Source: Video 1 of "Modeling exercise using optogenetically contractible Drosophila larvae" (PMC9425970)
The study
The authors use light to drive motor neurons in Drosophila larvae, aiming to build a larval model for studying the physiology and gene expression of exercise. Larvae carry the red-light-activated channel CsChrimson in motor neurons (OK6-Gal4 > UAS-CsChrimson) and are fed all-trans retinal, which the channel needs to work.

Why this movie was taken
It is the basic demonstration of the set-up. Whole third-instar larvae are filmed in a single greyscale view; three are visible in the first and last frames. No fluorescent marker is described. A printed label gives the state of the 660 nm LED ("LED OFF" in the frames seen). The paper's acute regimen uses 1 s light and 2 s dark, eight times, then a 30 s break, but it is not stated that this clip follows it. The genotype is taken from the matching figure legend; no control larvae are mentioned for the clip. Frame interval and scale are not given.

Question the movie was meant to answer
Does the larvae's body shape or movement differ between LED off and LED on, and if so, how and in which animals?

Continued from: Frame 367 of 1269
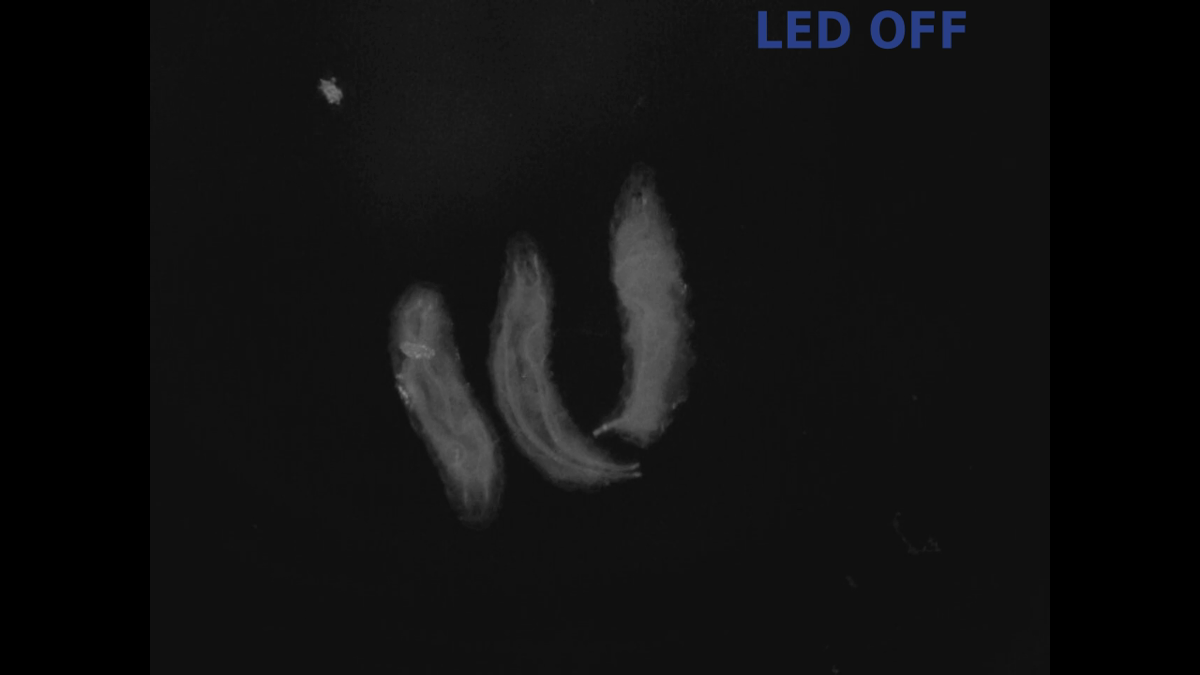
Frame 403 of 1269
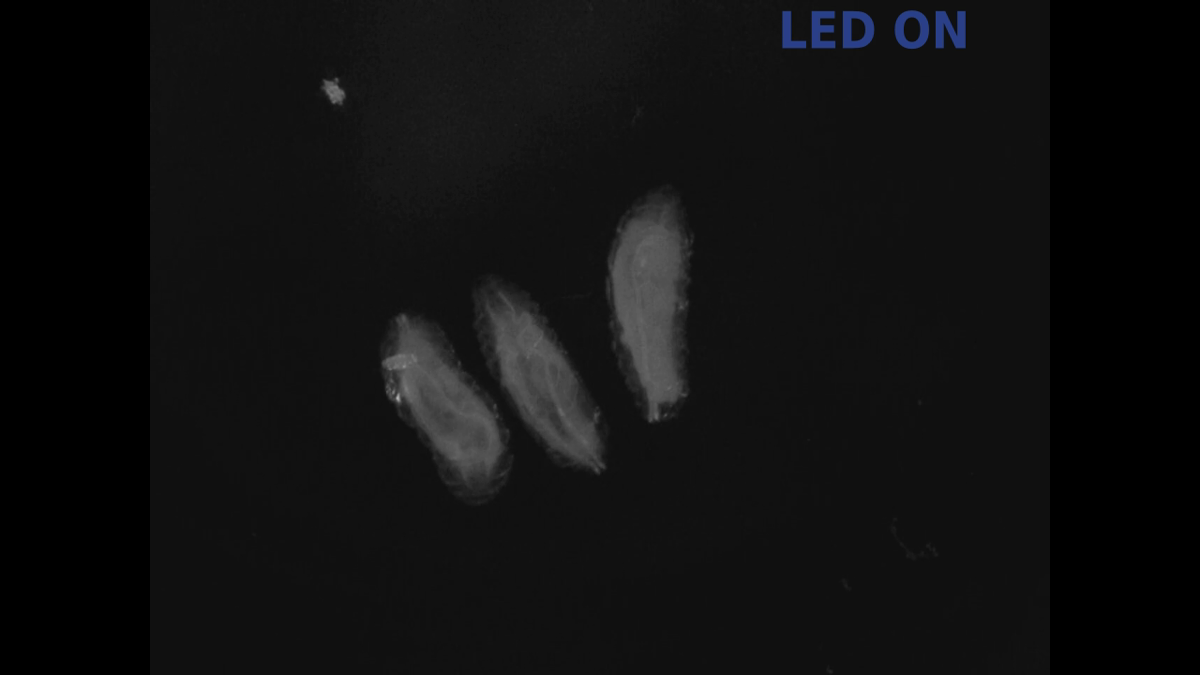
A second light pulse overrides the larvae's own postures again, so the response is repeatable. With the LED off, the left-hand and right-hand larvae mostly hold their re-extended shapes, while the middle larva bends its tail further and then swings it back just before the label changes, a movement of its own. The label reads ON by frame 376, but the shared shortening starts about six frames later, together with the faint glow that probably marks the real light; within three more frames all three are markedly shorter and thicker. The left-hand larva then barely shortens further, while the other two lose nearly another tenth. They end about 17% (left), 27% (middle) and 21% (right) shorter than at the start, as expected if CsChrimson keeps motor neurons driving muscles toward their shortest length.

That final length nearly matches the one reached under the first pulse, so the smaller fall reflects a shorter starting length, not a weaker contraction.

The middle larva's bow straightens and the right-hand larva's sideways tail is pulled in, so both sides are probably contracting and overriding the one-sided tone. In the left-hand larva, the tail shortens while folds form at the head, so both ends take part. Repetition from new postures makes coincidence unlikely, but without a control a repeated startle response is not excluded.

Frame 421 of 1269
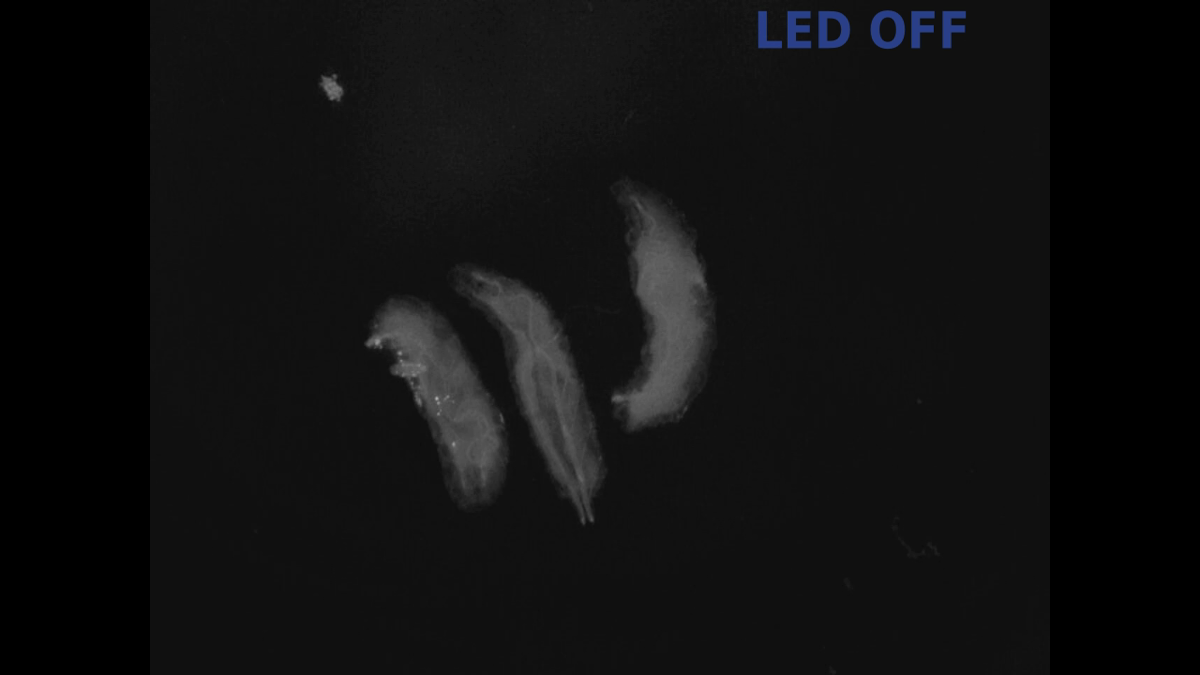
The second contraction releases as the light ends, and each larva's own muscle control returns at once. The right-hand larva begins first, pushing out a narrower head while the label still reads ON, and the left-hand larva lengthens slightly with it. By the ON-OFF changeover the middle larva is also slightly longer, and within about six more frames it re-extends by nearly a third, the right-hand larva by about an eighth and the left-hand larva only a little. The middle larva's tracheal trunks pull straight and its posterior spiracles protrude, as expected when longitudinal muscles slacken and fluid pressure refills the tube.

Relaxation is uneven: the right-hand larva bends both ends toward its neighbours into a C, the middle larva tips its head, and the left-hand larva hooks its tail and probably rolls, carrying the bright oval to its edge and exposing speckled, probable denticle belts.

The early start does not require failing drive, such as channel desensitisation or synaptic fatigue. The faint background glow, probably stray LED light, is already gone by frame 406, just before the first lengthening and about nine frames before the label changes. As after the first pulse, release follows the light within a few frames, and the printed label is imprecise.

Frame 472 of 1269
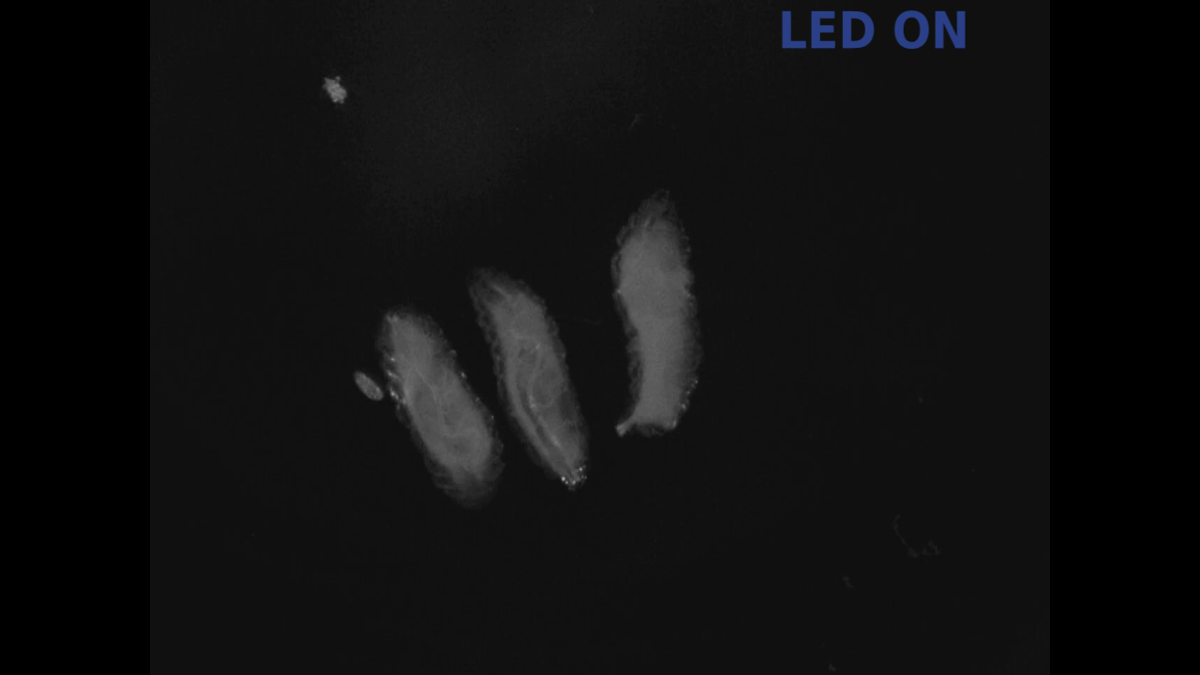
A third light pulse overrides the larvae's resting postures again, now from a quiet baseline. In the dark, the right-hand larva pushes out a thin tail tip toward its neighbour and deepens its C. The middle larva first elongates by about a tenth, then draws in its posterior spiracles and bends its head. All three then hold almost still for at least 16 frames, probably under steady one-sided muscle tone.

Within nine frames of that stillness, with the LED now on, all three are shorter, thicker and straighter. Each loses very roughly a fifth of its length, and the right-hand larva's C and tail are pulled in. CsChrimson is probably driving muscles on both sides together. This time the label, the faint stray glow and the first shortening agree to within about three frames, so the response follows the light very quickly. The strength argues against lasting channel or synaptic fatigue, though startle is still not excluded.

As the left-hand larva contracts, the bright oval comes to lie free beside it, so the oval was probably an adhering particle and not part of the animal.

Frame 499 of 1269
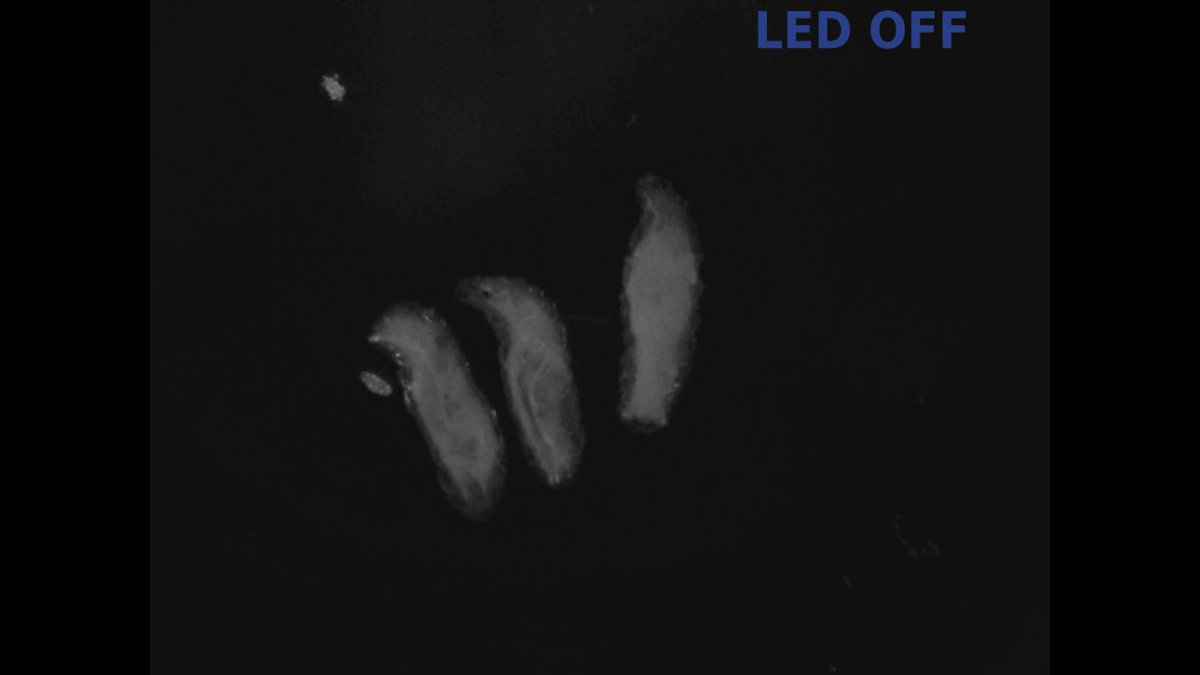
The third contraction holds while the LED is on, then breaks down unevenly as shared motor drive gives way to each larva's own control. All three tighten slightly at first and then stay short and thick for at least 13 frames, reaching about the same minimum lengths as under the earlier pulses, so drive shows no clear weakening.

The faint background glow, probably stray LED light, is gone by frame 490, a few frames before the label changes, and the right-hand larva starts to push out a narrower head at about that moment. By 496 the middle larva's head has narrowed too, while both trunks remain thick; the left-hand larva is still short. About three frames later, the middle larva's head hooks sideways and the left-hand larva hooks its tail. In the right-hand and middle larvae anterior longitudinal muscles probably slacken first, letting fluid pressure extend the head; in the middle larva one-sided tone then bends it.

Re-extension is still partial, and the right-hand larva's tail stays blunt. Release within a few frames of the light's real end now repeats across all three pulses.

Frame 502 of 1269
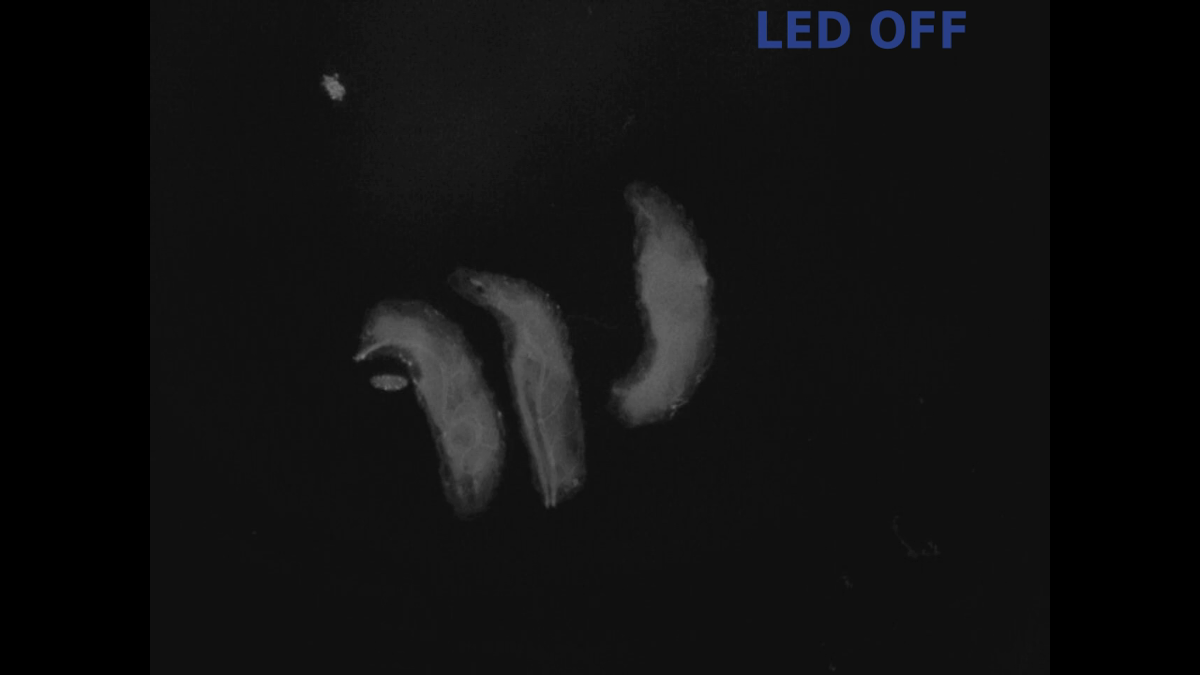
Recovery now reaches the rear ends, and muscle tone becomes one-sided again, as each larva replaces the shared light-driven contraction with its own posture. The middle larva changes most clearly: within about two frames its tail lengthens, its paired posterior spiracles push out, and its tracheal trunks pull from wavy to straight. Its head had already extended, so its rear longitudinal muscles probably slackened later, letting fluid pressure fill the tail segments. This fits front-first release in this animal.

The right-hand larva swings its tail sideways toward its neighbours and bows its trunk into a C, with little change in length along the body. It held a similar curve before the pulse, so the same one-sided drive may have persisted or restarted once the imposed contraction ended.

The left-hand larva bends more deeply at its already hooked end, while the opposite end hardly moves. Release is therefore locked roughly to lights-off, but its form differs between animals.

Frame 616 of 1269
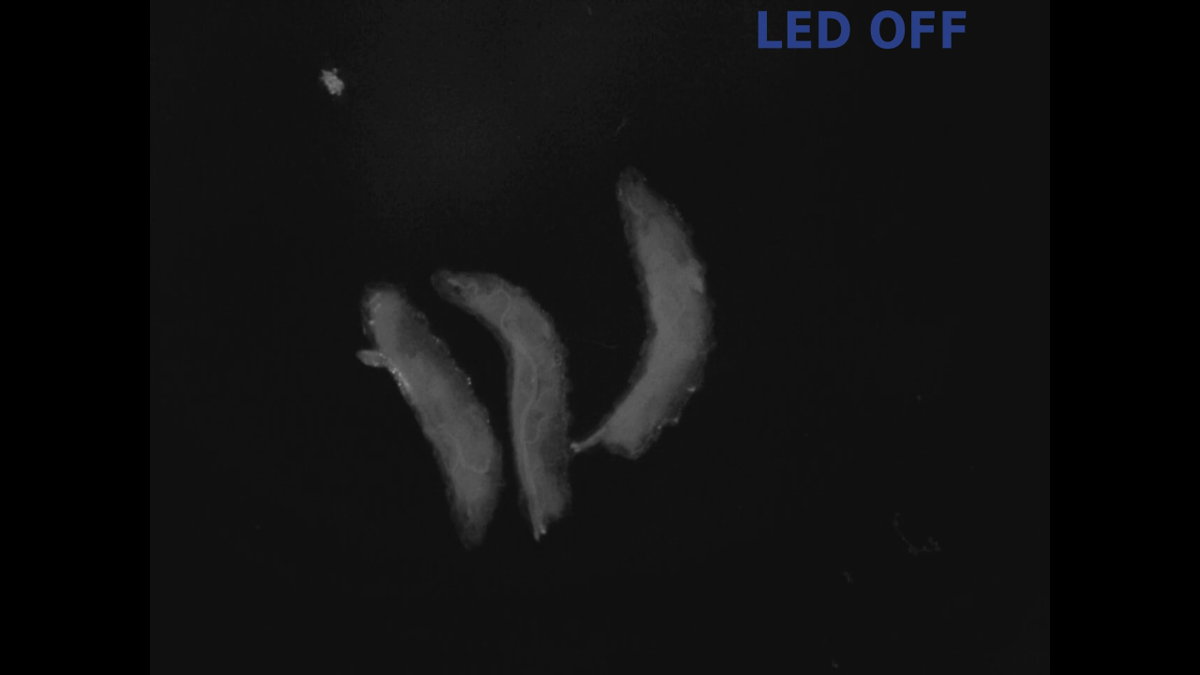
With the LED off, the larvae go on recovering and settle into self-generated postures, still without a tail-to-head crawling wave. Most re-extension comes in about the first 19 frames. The right-hand larva pushes out a thin tail stalk, probably carrying its posterior spiracles, and swings it toward the middle larva, which also lengthens its tail. Slackening rear longitudinal muscles probably let fluid pressure and circumferential tone drive these segments outward.

Slower adjustments follow. The left-hand larva gradually opens its hooked tail end until its body is nearly straight, while its probable head extends and tapers. A ring-like internal structure fades from view, suggesting a slight roll as one-sided muscle tone falls. The right-hand larva partly relaxes its C but keeps its tail extended. The middle larva holds its bent head, although its tracheal trunks overlap more, probably because it has turned slightly about its long axis.

Recovery is still incomplete: at the end the three remain very roughly 5 to 12% shorter than before the first pulse, the left-hand larva most, so some longitudinal tone probably persists. No shared shortening appears during this long dark period, strengthening the link between light and contraction.

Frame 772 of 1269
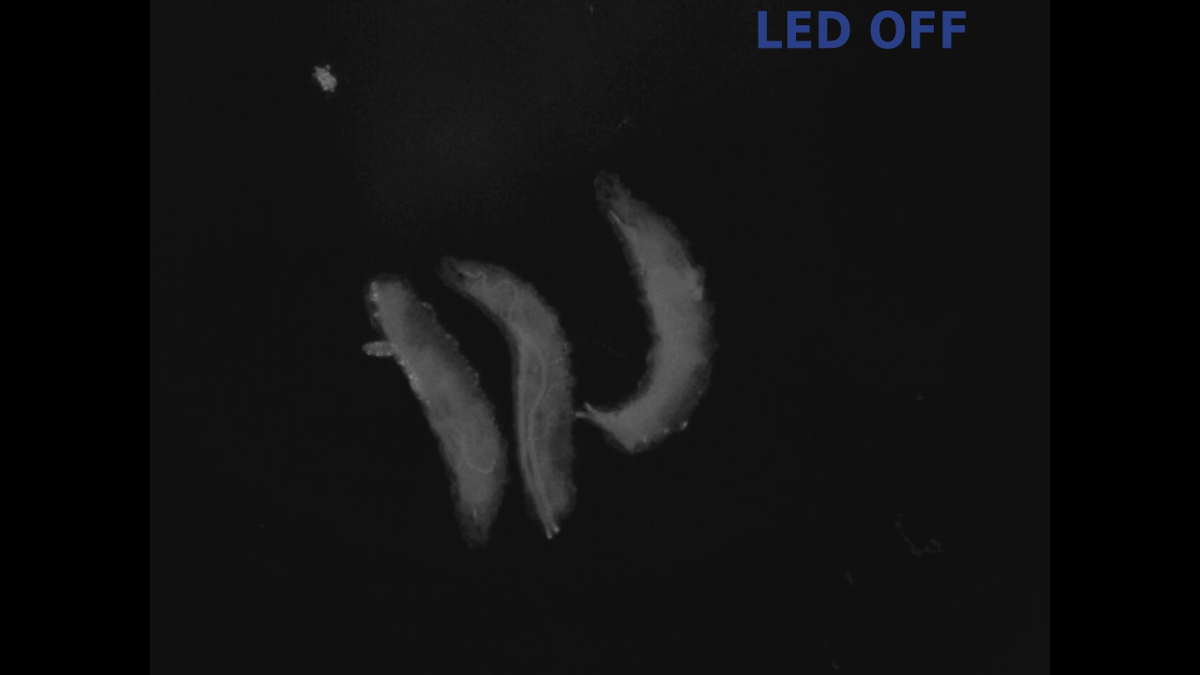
With the LED off, the larvae stay mostly quiet, making slow postural changes of their own with no crawling wave or shared contraction. The left-hand larva hardly changes. The middle larva keeps its curve, but its tracheal trunks gradually separate into two parallel tubes toward the tail, probably because it is rolling back about its long axis and undoing the slight turn noted earlier.

The right-hand larva is the most active. Its head drifts slowly toward its neighbours while a bright line appears behind it, probably a tracheal trunk exposed by a slight roll. Its tail stalk then resolves into a fork, which supports paired posterior spiracles at its tip. Late in the interval the rear third swings forward and deepens the C, probably as inner-side posterior longitudinal muscles contract.

This bend comes from the rear, unlike the head-led turn before the first pulse, so one-sided drive can arise in different body regions without light.

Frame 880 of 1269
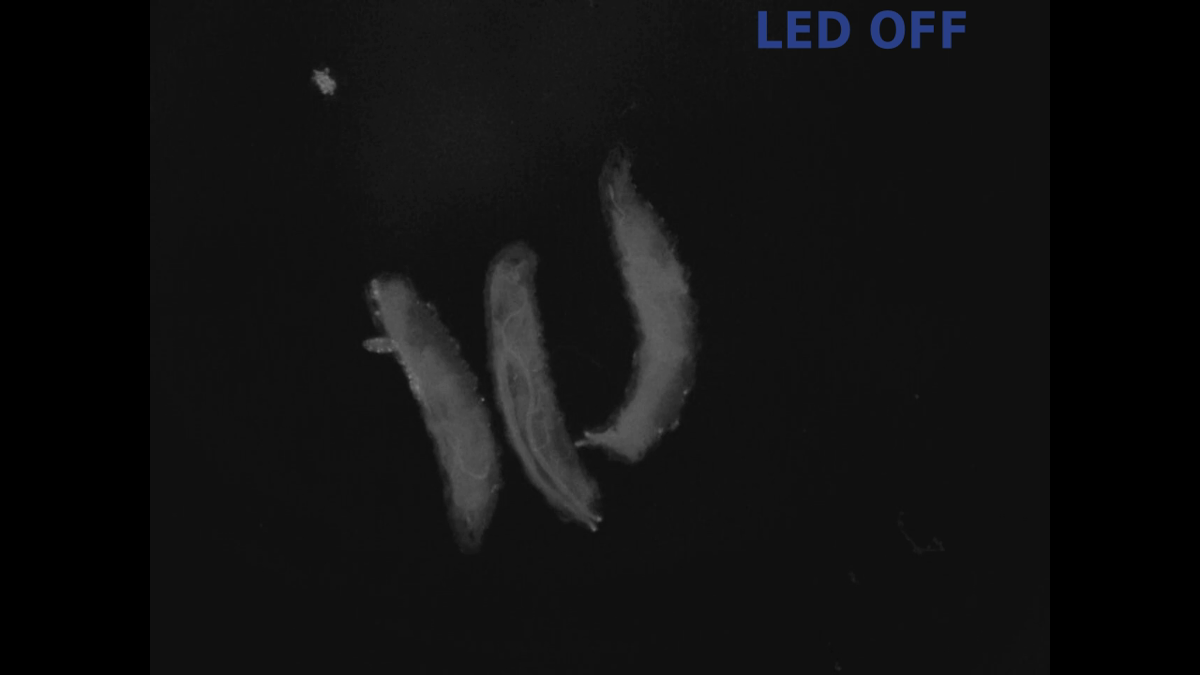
With the LED still off, the middle larva replaces its long-held bend with the opposite one, so its own circuits can hand muscle tone from one side of the body to the other. It keeps its head turned toward the left-hand larva for roughly the first two-thirds of the interval, then straightens its front and swings its head across in the last 36 frames or so. Its tail moves the same way while its mid-trunk bows the other way, again suggesting weak grip. Longitudinal muscles on the old inner side are probably relaxing as those opposite contract. Its head also becomes blunter and its body slightly shorter, perhaps from some two-sided contraction or a head tipped out of plane.

The right-hand larva gradually extends and slims its head while opening its C slightly; its forked tail pulls in early, then pushes out again. The left-hand larva hardly changes, so activity stays independent, with no crawling wave evident.

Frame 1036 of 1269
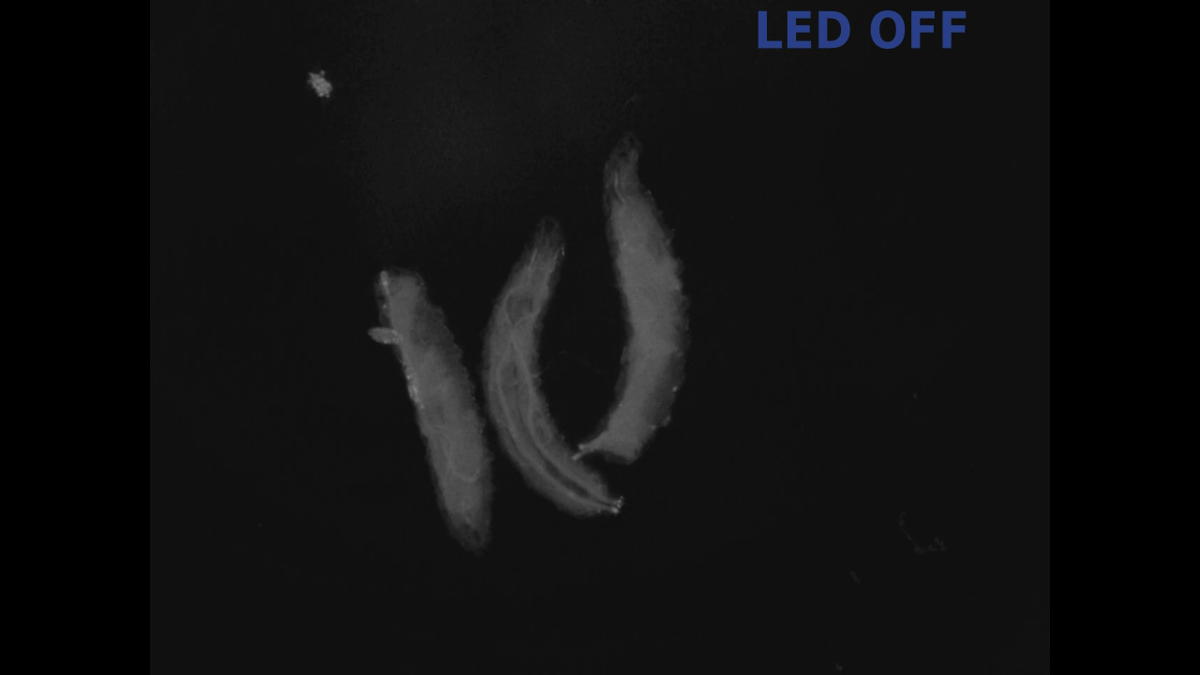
With the LED still off, the middle larva builds its new bend from head to tail while lengthening, so its own circuits are combining one-sided tone with re-extension. First its blunt head hooks toward the right-hand larva and stays drawn in for about 30 frames. The front then unfurls and slims over about the next 40 frames as the bend spreads back through the front half. The tail swings the same way more gradually, completing a C that bows toward the left-hand larva. Inner-side longitudinal muscles are probably recruited in progressively more posterior segments.

Its body gains about 15% in length, almost all while the front unfurls, and its front tracheal trunk pulls from wavy to straighter. The length then holds and slips back slightly, although the head looks slimmer at the end. Slackening outer-side muscles probably let fluid pressure and circumferential tone extend it, which supports real shortening earlier rather than only a tipped head.

The right-hand larva extends its head slightly and the left-hand larva barely changes shape. Elongation in one animal again contrasts with the shared, light-locked responses.

